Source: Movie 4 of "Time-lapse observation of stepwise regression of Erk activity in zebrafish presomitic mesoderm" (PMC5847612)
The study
The authues express a FRET-based biosensor for Erk kinase activity in living zebrafish embryos and film the presomitic mesoderm (PSM), the tissue that segments into somites, in control embryos and in embryos lacking the segmentation clock genes her1 and her7.

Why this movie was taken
It follows somite-boundary cells back in time in a control embryo (biosensor mRNA, with or without control morpholino; which is not stated). Imaging began around the 8-somite stage, by confocal z-stacks every 5 min at 28.5 °C, embryo mounted laterally. The movie plays in reverse: the printed clock (h:min) runs from 02:25 to 00:00. Both panels show the same FRET/CFP ratio, which reports Erk activity (red high): left, 8-colour map; right, 3-colour map (red high, white intermediate, blue low). Dots (white left, green right) mark tracked anterior boundary cells of somite S13 and of the forming somite, the future S14. Arrowheads, where present, are the authors' marks for an Erk activity border. No scale is given for the movie.

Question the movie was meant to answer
Where, relative to the pattern of Erk activity in the PSM, were the somite-boundary cells at earlier times?

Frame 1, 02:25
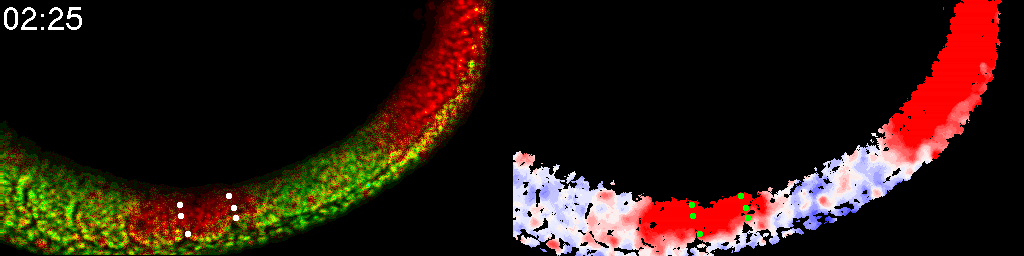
The presomitic mesoderm (PSM) stretches from the tailbud to the last somite and segments at its anterior end. From other work, tailbud-derived Fgf drives Ras-MAPK signalling to Erk and keeps posterior cells immature, while the her1/her7 clock oscillates. In zebrafish the PSM lengthens largely by compaction, with little new growth from behind (PMC7612712). As the axis extends, cells leave the Erk-active zone and become competent to segment, with the boundary itself appearing several cycles later. Because playback is reversed, the tracked cells will be followed from their boundary positions back towards the time their fate may have been set, and compared with the Erk pattern then.

At 02:25, the latest time, Erk is active in two separate domains. The posterior PSM, towards the tail, forms one block of high activity that falls over a few cell widths to the low-activity anterior PSM, where some mildly active patches remain; saturation of the three-colour map could hide a gradient inside the block. Cells along the outer, probably dorsal, margin have lower activity and may belong to another tissue. A second active domain fills S13 and the whole somite ahead of it, and reaches just under half an S13 length behind the S14 cells. The S13 boundary cells thus lie in its middle and the S14 cells near its posterior end, roughly three S13 lengths anterior to the PSM border. Boundary cells are therefore already far from that border.

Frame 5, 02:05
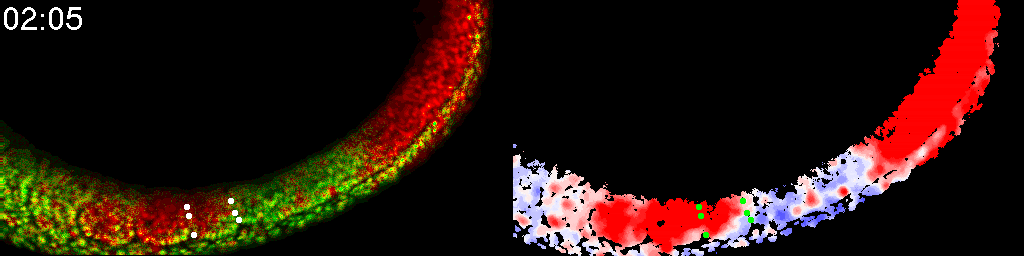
In forward time, both Erk-active domains shift tailward over these 20 minutes, while the boundary cells barely move within the tissue. The PSM border recedes only modestly: at 02:05 it lies about two and a half S13 lengths behind the S14 cells, against about three at 02:25, with a pale, fluctuating transition. This fits cells being left behind as the signal withdraws while the tail extends, probably through falling Fgf signalling, rather than migrating across the border.

The anterior domain is regulated separately. At 02:05 the S14 cells sit just outside its posterior edge; by 02:15 most of them are active, and by 02:25 activity has risen past them. A cleft opens beside the S14 cells between about 02:10 and 02:20, so Erk comes on as the somite separates. Meanwhile an active block about one somite long, two somites ahead of S13, steadily loses activity until little remains. This matches the transient Erk activation described in other zebrafish embryos, on in the forming somite, held in the newest one and falling in the next (PMC6337290). What switches it on here is not shown.

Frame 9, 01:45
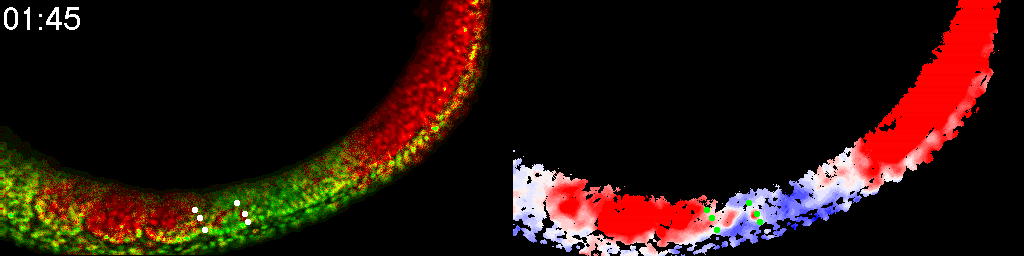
In forward time, from 01:45 to 02:05, the anterior Erk-active domain moves tailward past its cells by nearly one somite. At 01:45 the S13 cells lie at its posterior edge and the S14 cells about one S13 length beyond it, in low-activity tissue with only a patch of mild activity. By 02:05 S13 cells are inside and S14 cells at the edge. The S13 cells have mostly come on by 01:55, and the rise then spreads through S13 behind them, steadily rather than in one jump. The tracked rows keep nearly the same spacing, so activity probably turns on in place. During this rise a cleft opens beside the S13 cells, so reactivation accompanies separation of the somite. Three somites ahead of S13 a small active block fades, repeating the earlier loss one somite further anterior. Activation and shutdown thus probably follow somite age.

The PSM border retreats from the S14 cells by about half an S13 length, spread over most of the interval, with a pale, patchy margin whose jitter would hide small steps. Both tracked rows remain well anterior of the border, so the decisive crossing must lie earlier.

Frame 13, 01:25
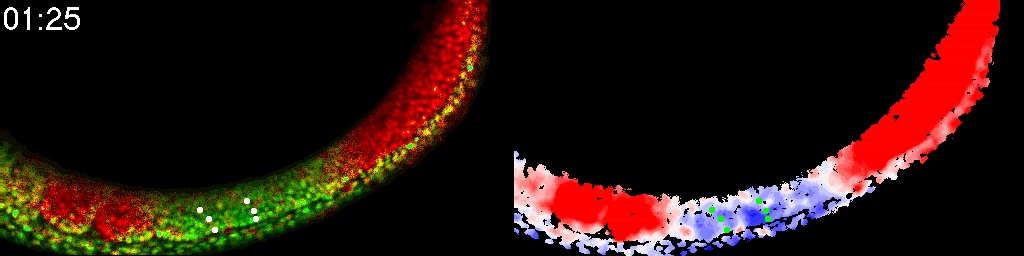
In forward time, from 01:25 to 01:45, the somite immediately ahead of S13 switches Erk on while older ones switch it off. At 01:25 high activity ends a little over one somite anterior to the S13 cells. The intervening tissue then brightens progressively until activity reaches them at 01:45. The clefts of the two active somites ahead shift only with the tissue, supporting activation in place. The somite four ahead of S13, still half active at 01:25, loses nearly all its activity. The one three ahead is strongly active at 01:25 and only begins a gradual decline, so each somite probably gets a transient pulse, offset by age.

At 01:25 both tracked rows sit in the low-activity zone between the two domains. The patch beside S14 is absent at 01:25 and builds up over the next 10 minutes, perhaps early activation in a few cells. The PSM border lies about two S13 lengths behind the S14 cells, widening by about half a length by 01:45, partly because the tracked tissue drifts anteriorly. Its outer and inner margins make their largest shifts at different times, so no single step can be picked out.

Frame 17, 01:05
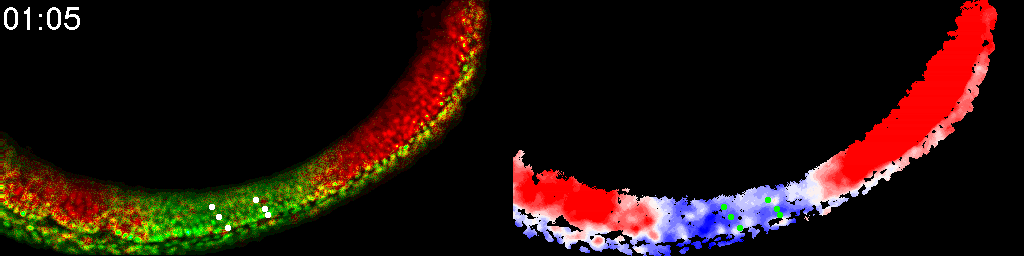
In forward time, from 01:05 to 01:25, the Erk-active posterior PSM withdraws from the boundary-fated cells. Its border lies roughly one and a half S13 lengths behind the S14 cells at 01:05 and about two at 01:25. The gap widens progressively rather than in one obvious jump, through tailward retreat of the border plus anterior drift of the tissue. The rows again keep their spacing, which supports cells being left in falling signal, probably Fgf, instead of migrating out. Both already sit in low-activity tissue at 01:05, so their exit came earlier, with S14 cells following S13 cells about one somite later.

The segmented tissue repeats its age-linked pulse. The somite two ahead of S13 is patchy and moderate at 01:05 and becomes uniformly active by 01:25, behind a cleft that shifts only with the tissue. The block four somites ahead declines, mainly after 01:15. A mild spot beside S13 comes and goes, so I would not read it as early activation.

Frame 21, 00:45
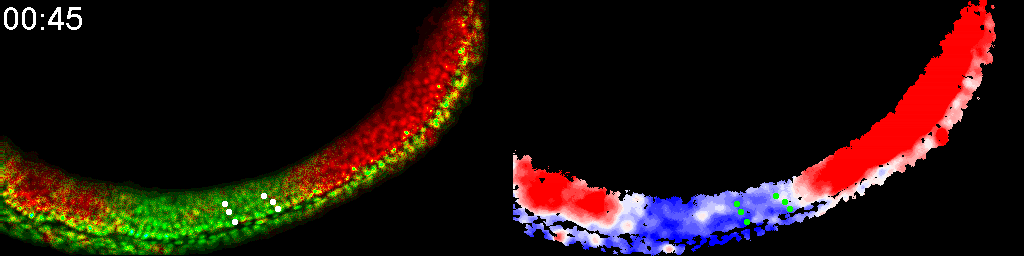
In forward time, from 00:45 to 01:05, the Erk-active zone withdraws from cells that seem only recently to have left it. At 00:45 the S14 cells lie just anterior to the border's pale margin, about a third of an S13 length away and about one length from saturated activity. By 01:05 these gaps are about one and one and three-quarters. Roughly two-thirds of a length lost per 20 minutes would bring one somite length in about 30 minutes, the cycle known at this temperature, so the retreat is probably paced to segmentation. About two-thirds of the gap comes from the border moving tailward and the rest from anterior tissue drift. The margin jitters too much to distinguish small steps from smooth retreat.

The S13 cells are already one somite deeper in low-activity tissue. Three somites ahead of S13, a half-active somite completes its rise to high activity. Two ahead, Erk activity climbs gradually from a low level to a patchy, moderate one, the start of the pulse described earlier.

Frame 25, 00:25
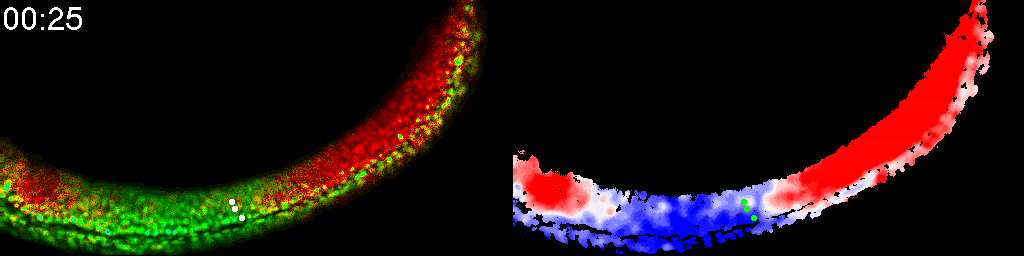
In forward time, from 00:25 to 00:45, about four-fifths of a somite's length of PSM, lying between the two tracked rows and just posterior to the S13 cells, loses its remaining Erk activity. At 00:25 it holds a tongue of intermediate activity whose margin is about half an S13 length behind the S13 cells; by 00:45 that gap exceeds one length. The pale margin moves most between 00:25 and 00:35, while the saturated zone retreats only about half as far over the interval, so the transition steepens. This is only slightly faster than the retreat from 00:45 to 01:05. It could reflect clock-gated shutdown of a cell group on top of Fgf withdrawal, since a stepwise border shift is reported in other zebrafish embryos (PMC6337290), but the fall here spans several frames and proves no step.

At 00:35 and 00:40 the S14 cells sit right at the border, where the authors' arrowheads point, about 1 h 45 min before 02:25. The future boundary thus coincides with an Erk border, suggesting but not proving that it is specified there. At 00:30 and 00:25 this row is unmarked, so its earlier position cannot be read.

Anteriorly, the somite three ahead of S13 switches Erk on, continuing the age-linked pulse.

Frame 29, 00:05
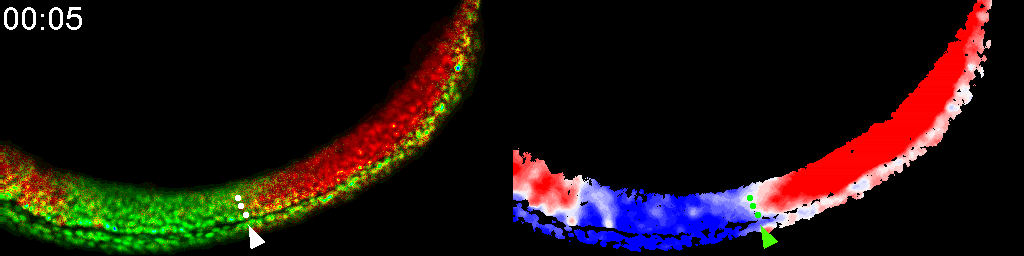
In forward time, from 00:05 to 00:25, the S13 boundary cells do what the S14 cells did later: they lie at the Erk border, then are left in low-activity tissue as it withdraws. At 00:05 and 00:10 they sit at the pale edge of the active PSM, where the authors' arrowheads point. By 00:25 a narrow low-activity strip separates them from it, through tailward retreat plus slight anterior drift of the cells.

S13 cells were thus at the border about 30 minutes before S14 cells, close to one segmentation cycle at this temperature. Repetition makes positional specification at this border more convincing, though the movie remains correlative and cannot show whether the clock triggers the retreat. S14 cells are unmarked; one somite further back, they would probably still be in active tissue. Saturation hides any change inside that block.

In the segmented tissue ahead, patchy activity consolidates into a stronger core and pale activity extends posteriorly, continuing the pulse.

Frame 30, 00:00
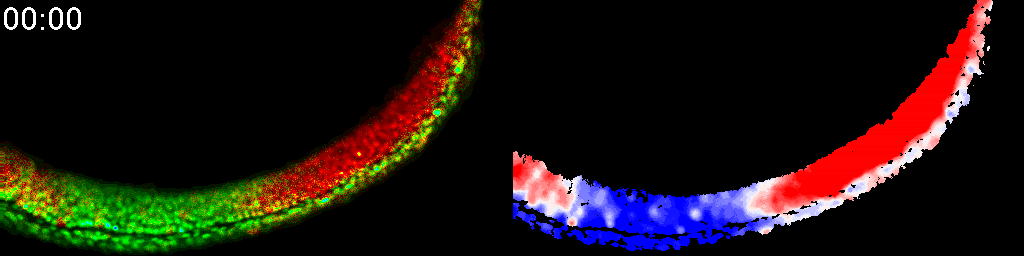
The PSM's Erk pattern hardly changes over these five minutes. At 00:00 a low-activity anterior PSM already meets the active posterior block across a narrow pale transition, close to where the S13 boundary cells are marked at 00:05. In forward time the pale margin fades very slightly at its anterior edge, which fits tailward withdrawal of the signal but is no larger than the usual flicker. The active somites ahead strengthen a little, consistent with the pulse described earlier.

The S13 cells are not marked at 00:00, so the track ends with them at the Erk border, as the S14 track did. Neither row is ever followed inside the highly active posterior PSM. Their earlier exposure to active Erk, and their exit from it, are therefore inferred from the border's retreat. The movie's answer is that successive boundary cells lie at the Erk border, about one cycle apart, roughly two hours before the final frame. This fits boundary positions being set there, but causation needs perturbation.

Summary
From other work, Fgf from the tailbud keeps Erk active in the posterior PSM while the her1/her7 clock oscillates. Cells left behind as the signal withdraws become competent to segment.

In forward time, a posterior Erk-active block persists throughout, ending anteriorly over a few cell widths. S13 boundary cells sit at its edge at 00:05–00:10, and S14 cells at 00:35–00:40. The border then retreats tailward while the tissue drifts slightly anteriorly and the rows keep nearly the same spacing, so the cells are left behind rather than migrating out. Relative to the cells, it retreats about one somite length per 30 minutes up to 01:40. By 01:05 both rows lie in low-activity tissue, with the border about one and a half somite lengths behind S14. By 02:25 that gap is about three.

A separate active domain moves down the forming and newly formed somites, about one somite per cycle. It reaches S13 cells around 01:45 and S14 cells around 02:10–02:15, as clefts open beside each row. By 02:25 it covers S13, the somite ahead and nearly half a somite length behind the S14 cells, while older somites have switched off. Because this domain advances through the tissue faster than the PSM border retreats, the low-activity zone between them shortens by about 40%, in line with the PSM shortening known in zebrafish (PMC5497808).

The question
Boundary cells were at the anterior edge of the Erk-active PSM, where high activity gives way to low: S13 at 00:05–00:10, S14 at 00:35–00:40, about one segmentation cycle apart. That is roughly 2 h 15 min and 1 h 45 min before the last time point. The later frames, 01:05 to 02:25, show them well anterior to it.

The movie answers the positional question clearly for these two boundaries in one embryo, within the width of the pale transition. It only partly covers their history: neither row is marked before its arrowheaded frames, so prior high activity is inferred. It does not show that the border sets the boundary, or that the clock drives its retreat.

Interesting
1. Erk switches back on in each row about 95–105 minutes after it sat at the PSM border, as the cleft opens, then off in older somites. The same on-off sequence is reported in other zebrafish embryos (PMC6337290). It could be an age-timed pulse serving epithelialisation or early muscle differentiation. I am confident of the pulse, unsure of its function. Brief MEK or Fgf receptor inhibition after border passage, scoring somite shape and muscle markers, would test it.

2. Between 00:25 and 00:45, about four-fifths of a somite's length of intermediate activity disappears while the saturated zone retreats only half as far. This could be clock-gated shutdown of a cell group, but my confidence is low: averaged across the tissue, the border's retreat from the S13 cells is close to steady from 00:05 to 01:40, with no clear 30-minute staircase. Stepwise shifts are reported elsewhere (PMC6337290). Faster imaging with an unsaturated scale, in control and her1/her7-deficient embryos, would show whether steps exist.

3. The low-activity zone becomes paler from 00:00 to 02:25. Basal Erk activity may rise, but sensor maturation or bleaching is equally plausible. A phosphorylation-dead sensor, or phospho-Erk staining at matched stages, would separate these.

